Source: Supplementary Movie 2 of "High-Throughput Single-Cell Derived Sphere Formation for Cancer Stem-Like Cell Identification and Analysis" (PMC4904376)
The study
The authors build a microfluidic chip with 1,024 microchambers meant to hold single cancer cells in suspension culture, so that spheres grown from one cell can be followed, retrieved and analysed.

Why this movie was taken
It is part of the basic description of how cells are loaded. MDA-MB-231 human breast cancer cells in medium are carried through the chip by gravity flow (a liquid height difference between inlet and outlet, no pump). Each chamber offers two fluid routes: a central path with a small opening (10 by 15 µm, smaller than a cell), which is the capture site, and a longer serpentine path. In this movie a captured cell already occupies the capture site when another cell is loaded. One chamber is shown in a single greyscale transmitted-light view; no fluorescent marker is described. The channels are 40 µm high. No scale bar, clock or frame interval is given, and the flow direction is not labelled in the frames.

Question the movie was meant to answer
What does a newly arriving cell do in a chamber whose capture site is already occupied, and what happens to the cell already there?

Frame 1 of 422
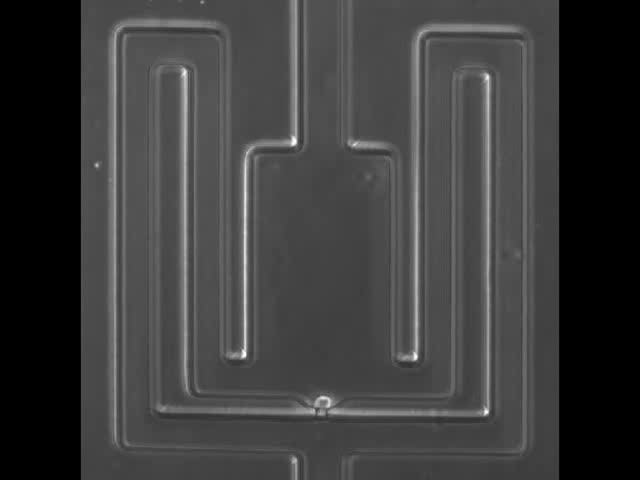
A single MDA-MB-231 cell is lodged at the chamber's capture site, where it acts as a soft plug in the central flow path. It sits in the shallow funnel on the chamber side of the narrow gap, so medium probably enters from the chamber's far end and leaves beyond the gap. Only the cell's rounded upper part shows a clear rim; its lower edge is lost at the gap's mouth, so the cell may already bulge slightly into the opening, although wall edges could hide it there. In the authors' companion movie, a freshly captured cell shows a nearly closed rim above the gap.

Medium can leave the chamber either through the short central opening or around the long serpentine arms on both sides. When the site is empty, the short path should draw enough flow to carry a cell to it. The opening is smaller than the cell, whose cortex and nucleus resist squeezing through, so gentle gravity-driven pressure can hold it without forcing it out. Once seated, the cell should raise the resistance of that path and divert flow into the serpentine, as in models of similar traps [PMC4661846], though it may not seal the gap completely.

The test is whether this diversion carries a newcomer past while the resident stays put, rather than being joined, dislodged or pushed through. No second cell is recognisable in the chamber or arms yet, and no part of the resident emerges beyond the gap.

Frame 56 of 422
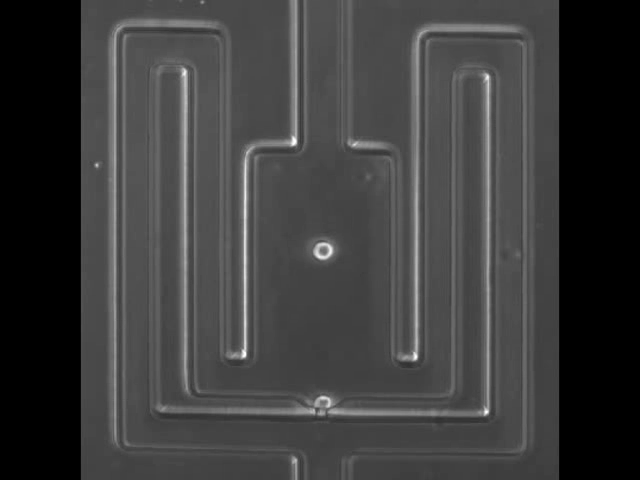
A second MDA-MB-231 cell has entered and is being carried as a passive passenger toward the occupied capture site, confirming that medium runs from the upper channel into the chamber. The newcomer stays round, with no visible stretching or protrusions, and it crosses far more distance per frame than crawling would plausibly allow.

The cell moves fast and steadily down the inlet, then slows abruptly as it enters the chamber and keeps slowing more gently, to roughly a quarter of its inlet speed. The chamber is about three times wider than the inlet, so the same flow spreads over a larger cross-section, which probably explains most of the braking. Settling toward the slower fluid near the floor could add to it.

The newcomer is still on the midline, heading toward the resident, so diversion has not yet been tested. A centred cell may simply be following evenly divided flow, or some leakage past the plug may be drawing it on. The resident has not visibly shifted or deformed.

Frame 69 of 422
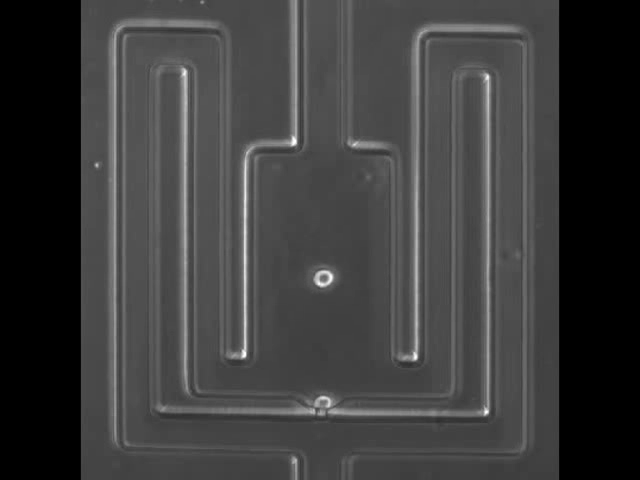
The newcomer is still a passive passenger, now moving at a nearly constant pace. It has travelled a bit over one cell diameter straight down the midline, with no measurable sideways drift. The braking seen at the entrance has levelled off, as expected where the chamber keeps a constant width, which supports the widening as the main cause.

Its outline varies slightly, from nearly round to a tilted oval, without protrusions. A suspended cell that is not perfectly spherical would look like this while slowly turning. Shear between faster mid-height fluid and slower fluid near the floor could be rolling it, but that is a guess, and mild deformation is not excluded.

The cell has not yet passed the ends of the inner walls, where medium can turn into the side arms, so its straight path still says little about diversion. About six cell diameters away, the resident remains seated, with no visible shift or squeezing into the gap.

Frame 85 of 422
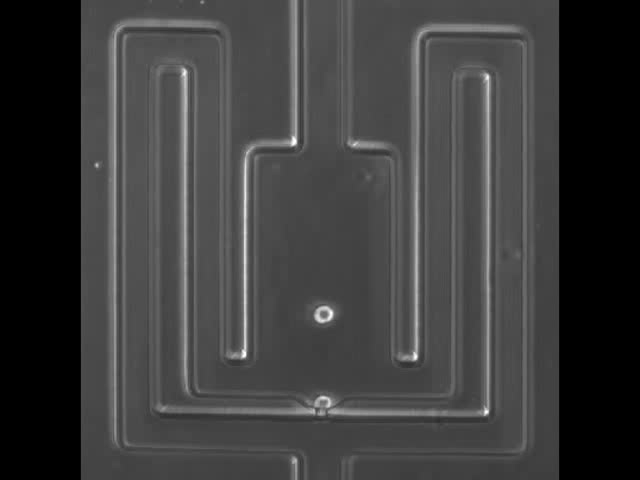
The newcomer is still carried by the medium and has advanced almost two more cell diameters along the midline, with no measurable sideways drift. Its pace is broadly steady, neither rising nor falling as it nears the resident; one brief standstill is probably a repeated movie frame rather than sticking to the floor. This argues against lasting adhesion and suggests that total flow through this part of the chamber is stable.

That total feeds both exits, so steady movement here cannot show how much medium leaks past the resident and how much leaves through the side arms. The newcomer is still over two cell diameters short of the inner-wall ends, where those streams should begin to part.

It remains compact, and its slightly tilted outline shows no clear turning cycle, so rolling remains unproven. The resident, now about four and a half cell diameters ahead, shows no visible shift or squeezing into the gap.

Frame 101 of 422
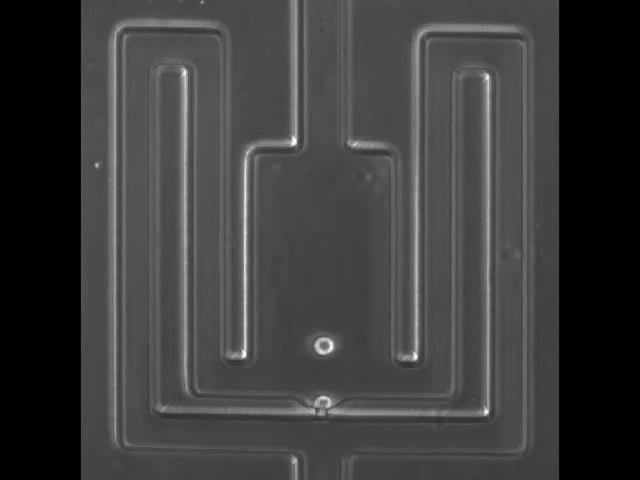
The newcomer is still carried passively by the medium, but it is now beginning to brake as it reaches the zone where the plug should matter. It advances a little under two cell diameters along the midline without measurable sideways drift, and its steps shorten steadily, by about a fifth in all. Its pauses are repeated movie frames rather than adhesion. Braking is expected here as medium starts to turn toward the side arms, which takes flow away from the midline.

The newcomer's centre lies about one diameter short of the inner-wall ends and three from the resident. On the midline the sideways pulls of the two arms should nearly cancel, so a small offset could later decide which way it goes.

A tiny dark speck has entered the inlet and is moving down it, showing that flow continues. It travels at roughly a quarter of the newcomer's speed there, probably because it lies near the floor or ceiling. The resident remains seated, with no visible squeezing into the gap.

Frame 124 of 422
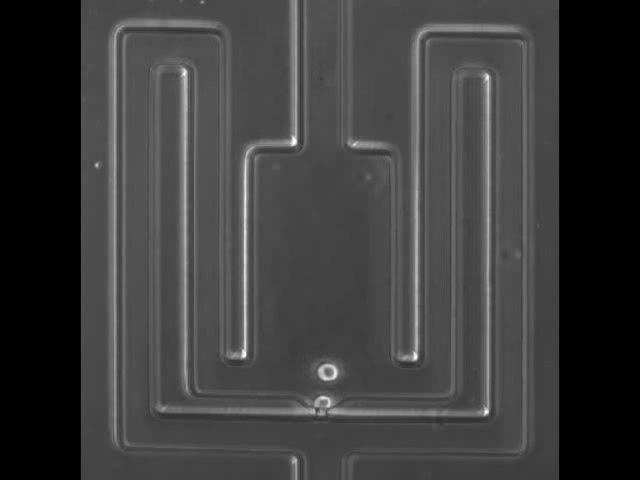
Diversion is beginning: the newcomer is entering the zone where medium turns from the midline into the side arms. It advances about one and a half cell diameters while its braking deepens, and it ends at about two fifths of its steady midline pace. It also shows its first measurable sideways drift, roughly a fifth of a diameter toward one arm, building gradually.

This combination fits a nearly stagnant zone ahead of the plug, where forward flow fades as sideways flow grows. A slightly off-centre cell is carried steadily farther to that side. Floor drag could slow it, but would not readily explain the drift. In the authors' companion movie of an empty site, a cell on the same approach loses only about a sixth of its pace and then speeds up into the opening. Most of the braking here is therefore probably due to the resident, though how tightly it seals the gap is not measured.

The newcomer, rounded and without protrusions, has passed the inner-wall ends but has not touched the resident; less than a diameter separates their edges. The resident remains seated and unchanged.

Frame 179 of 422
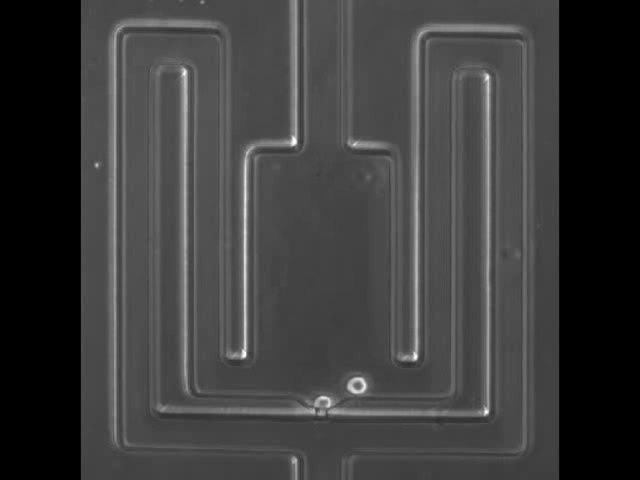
Diversion now wins over capture: the medium carries the newcomer past the resident and toward one side arm. The newcomer creeps forward about two thirds of a cell diameter and sideways about one and a half. At its slowest, just after its closest pass, it moves at only about a fifth of its steady approach pace. A narrow gap stays visible between the cells, roughly a third of a diameter at the closest point. Forward motion then fades to zero while sideways steps lengthen, with the largest at the end. This strengthens the stagnation-zone reading, because sideways flow should increase with distance from the midline.

The newcomer was not drawn into the funnel despite passing so close, whereas in the companion movie of an empty site a cell at this depth accelerates into the opening. Leakage past the resident is therefore probably weak compared with the side flow, though a complete seal is not shown. The newcomer's edge now lies near the chamber's end wall, which may also limit forward movement and slow it by drag.

The pair separates without visible tethers or stretching, so there is no sign of cell–cell adhesion or a rebound. The resident stays seated, with no visible displacement or squeezing through. The newcomer has yet to enter the arm.

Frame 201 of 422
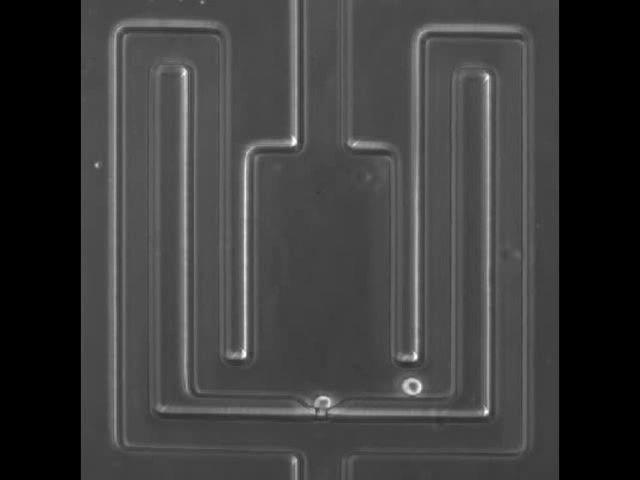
The diverted flow now has the newcomer firmly in its grip and is carrying it into the mouth of the side arm. The cell moves about three diameters sideways with almost no further forward motion, and it speeds up throughout. The last step is the fastest, at nearly twice its steady pace along the midline.

The gain is smooth, each step longer than the one before by roughly a fifth, with no sudden jump. That fits a cell leaving a stagnation zone, where sideways flow grows with distance from the midline. The speed rises somewhat faster than in simple proportion to that distance, probably because medium also converges and quickens as it nears the narrower passage between the inner-wall tip and the end wall. Escape from slower fluid beside the end wall could contribute.

The newcomer skims close to the end wall without sticking, so any adhesion is too weak or slow to resist this flow. It remains rounded, with no obvious stretching. The resident stays seated and unchanged as its neighbour leaves, so the passing cell has neither joined nor dislodged it.

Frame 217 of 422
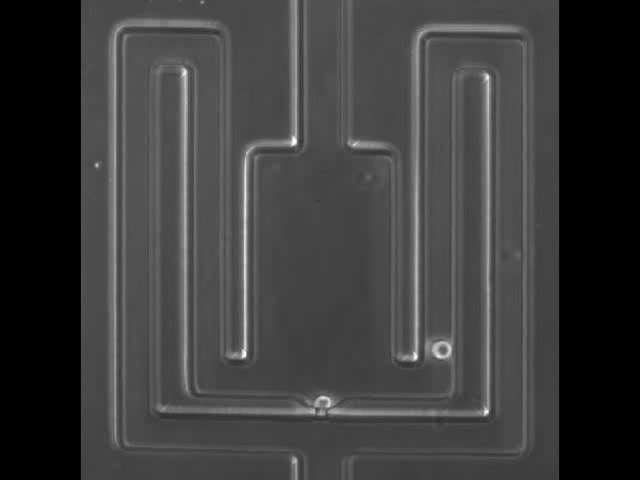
The newcomer has now turned into the side arm, so the chamber has routed it away from the occupied site rather than captured it. The cell rounds the inner-wall tip through about a right angle and travels back along the arm, opposite to the direction in which it entered. With no sign of active movement, only the medium readily explains this reversal. Its momentum should be negligible at this scale.

The newcomer slows modestly through the bend, then regains speed as it straightens out. The outside of a bend probably carries slower medium, and the arm then confines the flow. A brief standstill early in the turn again looks like a repeated frame. Having skimmed the end wall, the cell stays on the outer side of the arm, as expected where laminar streams do not mix. It remains rounded and does not stick, although the arm is only about one and a half cell diameters wide.

The resident stays seated, with no visible displacement or squeezing through the gap.

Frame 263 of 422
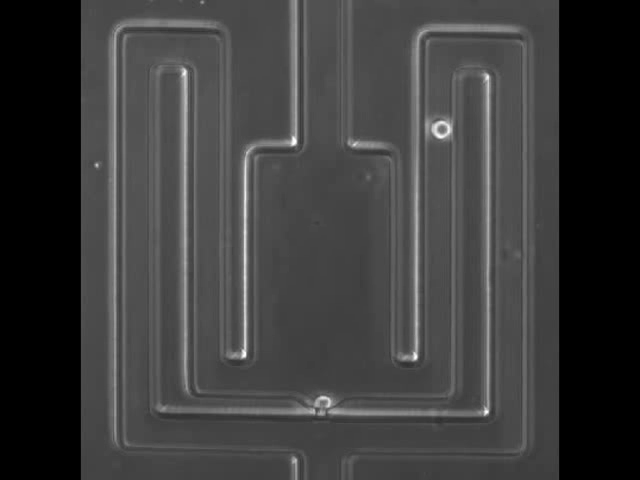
The medium is now carrying the newcomer steadily along the first straight limb of the serpentine, farther and farther from the capture site. The cell covers about eleven diameters at roughly twice its pace along the chamber midline. The arm is about a fifth of the chamber's width, so even half the total flow would run faster here. This speed fits a large share of the medium using the arms, but does not prove that the resident seals its gap.

The newcomer quickens by about a quarter over the first few diameters after the bend, then holds a constant pace although the arm's width never changes. It has probably shifted in height, or slightly off the outer wall, into faster fluid and then settled there; active movement is unlikely. It shows almost no sideways drift, as laminar flow predicts. Despite nearly filling the arm's width, it remains rounded and does not stick.

The resident remains seated, with no visible shift or squeezing through the gap. The newcomer has not yet reached the next bend.

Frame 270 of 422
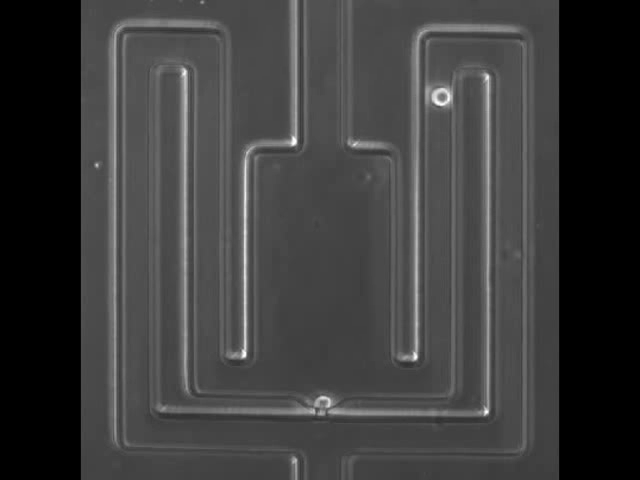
The medium keeps carrying the newcomer along the first limb of the serpentine, and the cell itself shows no sign of changing state. It advances a little over one and a half diameters, at the same pace as in the later part of the preceding stretch and with no measurable sideways drift.

Its progress is a standstill followed by two nearly equal steps. That pattern supports repeated movie frames rather than adhesion and release, and it shows that the cell has kept the plateau speed it reached after quickening out of the bend. Steady transport in a channel of constant width implies roughly constant flow.

The cell stays very slightly closer to the wall that was outermost at the last bend. That wall becomes the inner side of the next turn, now about one and a half diameters ahead, so the cell should round it on the inside if it keeps its streamline. It remains round and compact, and the resident stays seated with no visible squeezing through the gap.

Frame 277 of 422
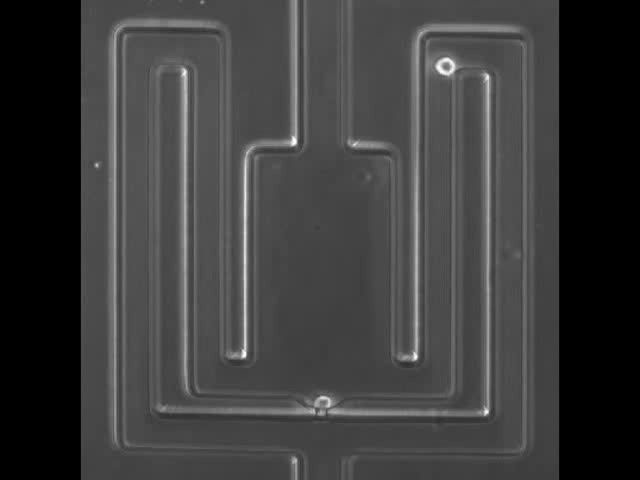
The medium is starting to turn the newcomer around the inner corner of the second bend, the side predicted from its earlier streamline. The cell advances about one and a half diameters along the limb, then its path begins to tilt: nearly all of the sideways shift, roughly a fifth of a diameter, comes as it draws level with the tip of the dividing wall. Such late turning suits slow viscous flow, in which a cell with negligible momentum follows the local stream as it curves.

Its pace before the final repeated frame is about the same as in the preceding stretch, so it shows no clear braking or sticking as it skims the corner. Its outline becomes slightly oval, with a faint point toward the wall. Slow rotation or mild shear deformation could cause this, but optical overlap with the wall edge is equally plausible, so it is not evidence of adhesion.

The resident remains seated, with no visible shift or squeezing through the gap.

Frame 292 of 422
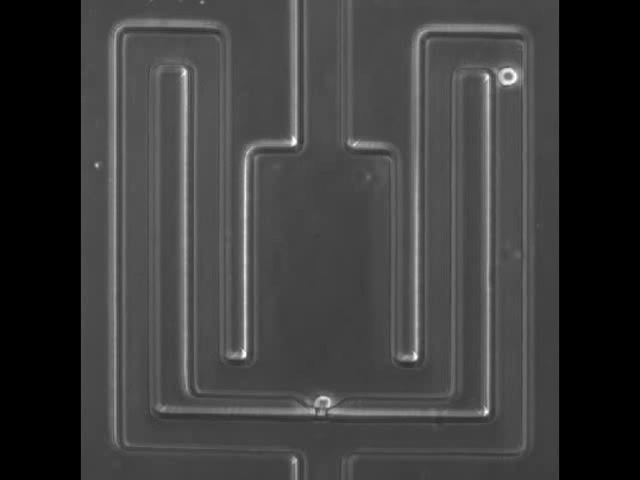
The medium has carried the newcomer around the second bend and into the outer limb of the serpentine, so it is again heading toward the outlet side, now on a route that bypasses the resident. It covers about four cell diameters, crossing the tip of the dividing wall and then turning down its far side.

It skims both corners of the dividing wall, as its earlier streamline predicted, but crosses the short link between them nearer the middle, leaving a clear space from the wall's tip. It enters the outer limb close to its midline. Its pace dips by only about a tenth at the corners and recovers between and after them. Keeping its pace so close to the wall argues against adhesion strong enough to hold it.

The faint point seen at the corner is gone and the cell looks round, without a trailing tether, so that shape was transient or optical. The resident stays seated, with no visible displacement or squeezing through the gap.

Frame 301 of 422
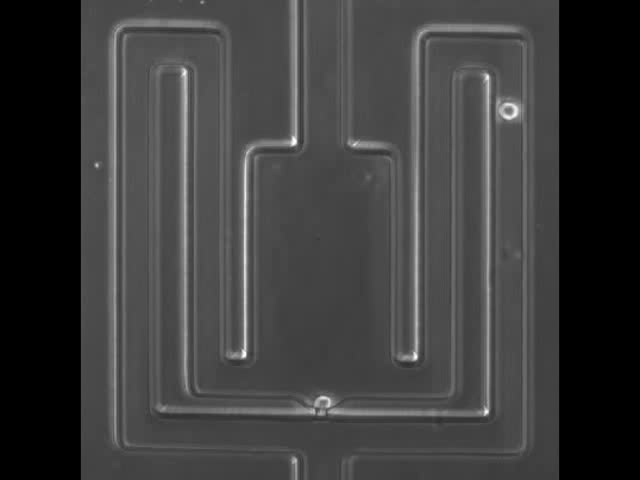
The medium has begun carrying the newcomer down the outer limb toward the outlet side. The cell covers a little under two diameters in two nearly equal steps, then stays exactly in place for the last few frames. Equal steps with standstills between them again look like repeated movie frames. Sticking and release would more likely give uneven steps, although a brief arrest cannot be ruled out until the cell moves on. The average pace is compatible with that along the first limb, as expected if the same flow passes through limbs of similar width.

The cell shows no measurable sideways drift after the bend. Its remaining offset toward the dividing wall is now too small to separate confidently from the limb's midline. It remains round and untethered, so this passage has left no visible lasting deformation. The resident stays seated, with no visible shift or squeezing through the gap.

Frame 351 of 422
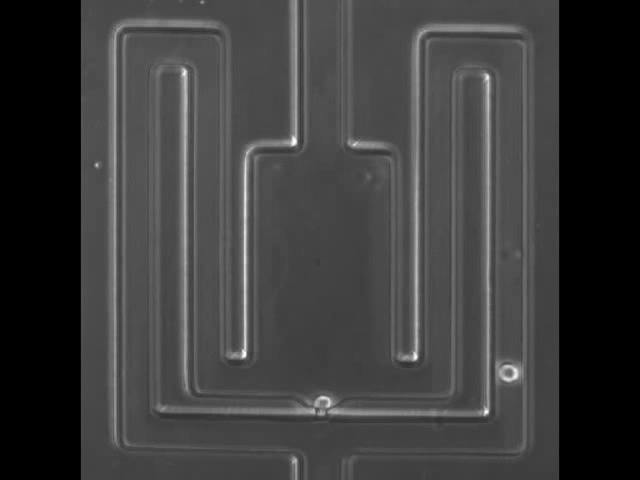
The medium is carrying the newcomer down the outer limb of the serpentine at an essentially constant rate, so it has travelled on past its brief standstill without having stuck. It covers about thirteen cell diameters, and its uneven progress breaks down into equal increments of just under one diameter. Adhesion and release would hardly produce such regular steps, so repeated movie frames are now the best explanation for the pauses. Its average pace is close to that along the first limb, as expected if the same flow passes through both.

The cell stays round near the limb's midline, with no sideways drift, and passes a stationary blurred spot without slowing or displacing it; the spot is probably outside its path. There is still no sign of spreading or active migration.

The newcomer is now about two diameters short of the dividing wall's outlet-side corner. The resident remains seated, with no visible shift or squeezing through the gap.

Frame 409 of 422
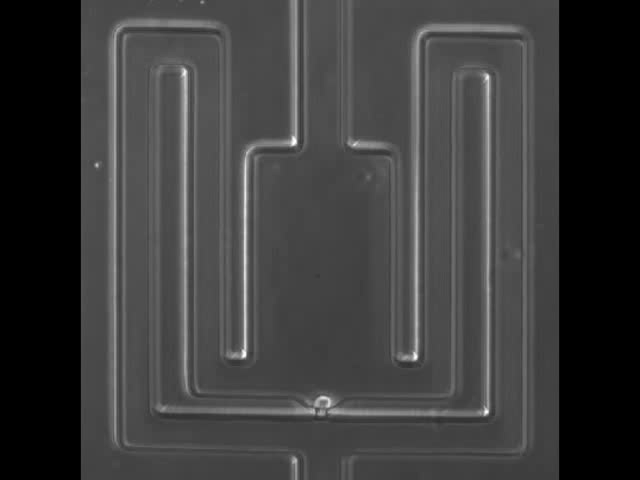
The flow has completed the bypass: the newcomer rounds the dividing wall's outlet-side corner, travels back toward the midline beyond the resident and then leaves the field through the outlet. It slows only slightly at the corner and keeps a nearly constant pace along the crossway, so neither the corner nor the wall arrests it.

On turning into the outlet the cell abruptly quickens, by about half. Medium from the opposite arm, and any leakage through the gap, probably joins here, so a single channel carries the combined flow. The cell is still a little under half a diameter toward the side it came from, as expected where laminar streams merge side by side with little mixing. It is already in the outlet when last seen and is gone by the current frame; its final exit is therefore inferred.

The resident remains seated, with no visible displacement or squeezing through the gap. In this passage, the chamber rejected a second cell and retained its first without visible contact. Complete sealing of the gap and the cells' viability remain untested.

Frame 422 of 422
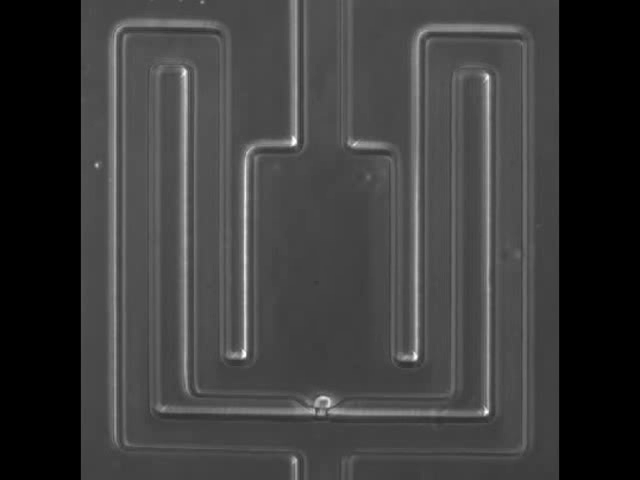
The chamber has returned to its one-cell state: the resident MDA-MB-231 cell still occupies the capture site, and no further cell enters or reappears after the newcomer's departure. The resident shows no measurable shift or change in outline, and it sits no deeper in the gap's mouth than at the start.

Medium probably still flows, because a tiny dark speck on the chamber midline drifts a little under half a cell diameter toward the resident. It moves far more slowly than the newcomer did there, as expected if it lies in the slow fluid near the floor or ceiling. The resident's stillness is therefore probably retention under continuing gentle pressure rather than the result of stopped flow. In other work, MDA-MB-231 cells of about 18 µm pushed by a syringe pump squeezed fully into a channel 10 µm wide and 28 µm high within about ten milliseconds [PMC10786721]. Low pressure, as well as the cell's stiffness and the still smaller opening, probably keeps it in place.

For this one encounter, the newcomer bypassed and the resident stayed. How reliably other cells do the same, and whether the resident survives to form a sphere, cannot be judged here.

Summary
The chamber uses a suspended MDA-MB-231 cell as a soft plug. The resident sits over an opening smaller than itself, perhaps bulging slightly into its mouth, held by gentle pressure and its own resistance to squeezing, and probably raises the central path's resistance so that more medium takes the serpentine. No clock is given, so times are frame numbers.

At frame 1 only the resident is present. By frame 56 the medium has carried in a second cell, which moves down the midline at a steady pace until about frame 85. It then brakes (85–124) and drifts sideways (101–124), as expected in a near-stagnant zone ahead of the plug. It passes closest to the resident near frame 150, leaving a narrow gap, accelerates smoothly into one side arm by 217, and reaches the outer limb by 292. It rounds the outlet-side corner, quickens as it enters the outlet near 402, and is gone by 409. At frame 422 the resident remains seated, with no visible change in outline. Pauses along the route are repeated movie frames rather than adhesion.

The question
The newcomer bypasses the occupied site through one serpentine arm and leaves by the outlet, while the resident stays where it was, neither joined, displaced nor pushed through. For this encounter the movie answers clearly. Frames 101–217 show the approach, diversion and turn into the arm; 292–351 show the bypass; 409 shows the newcomer gone, its last step out being inferred; frames 1 and 422 show the same resident position.

The mechanism is partly answered. In the authors' companion movie of an empty site, a cell loses only about a sixth of its pace on the same approach and then accelerates into the opening; here the newcomer almost stalls and is carried aside. That comparison fits flow blocked by the resident, as in models of similar traps [PMC4661846], but leakage was not measured, and one encounter of each kind cannot give a success rate.

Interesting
The resident shows no visible creep through the opening. In other work, pumped flow pushed MDA-MB-231 cells of about 18 µm into channels 10 µm wide within about ten milliseconds [PMC10786721], so low pressure and the smaller opening probably matter as much as cortex and nucleus; confidence is moderate, because slow or vertical deformation could be missed. Raising pressure stepwise, with and without latrunculin, would test this and show whether capture favours larger or stiffer cells, which could bias which cells found spheres.

The newcomer skims the end wall and wall corners without lasting arrest. Adhesion may be too weak or slow under this flow, or the cell may never touch the wall; I am fairly sure of the non-arrest, not its cause. Varying flow, surface coating and integrin blockade would separate these.

A dark speck enters the inlet near frame 91 and drifts down the midline toward the resident until 422, at roughly a quarter of the newcomer's speed in the same places. Both slow about fourfold from inlet to chamber, which supports the widening as the main brake there. The speck may be cell debris near the floor or ceiling that could reach the resident; identity and fate are uncertain. Longer imaging with membrane and viability dyes would help.

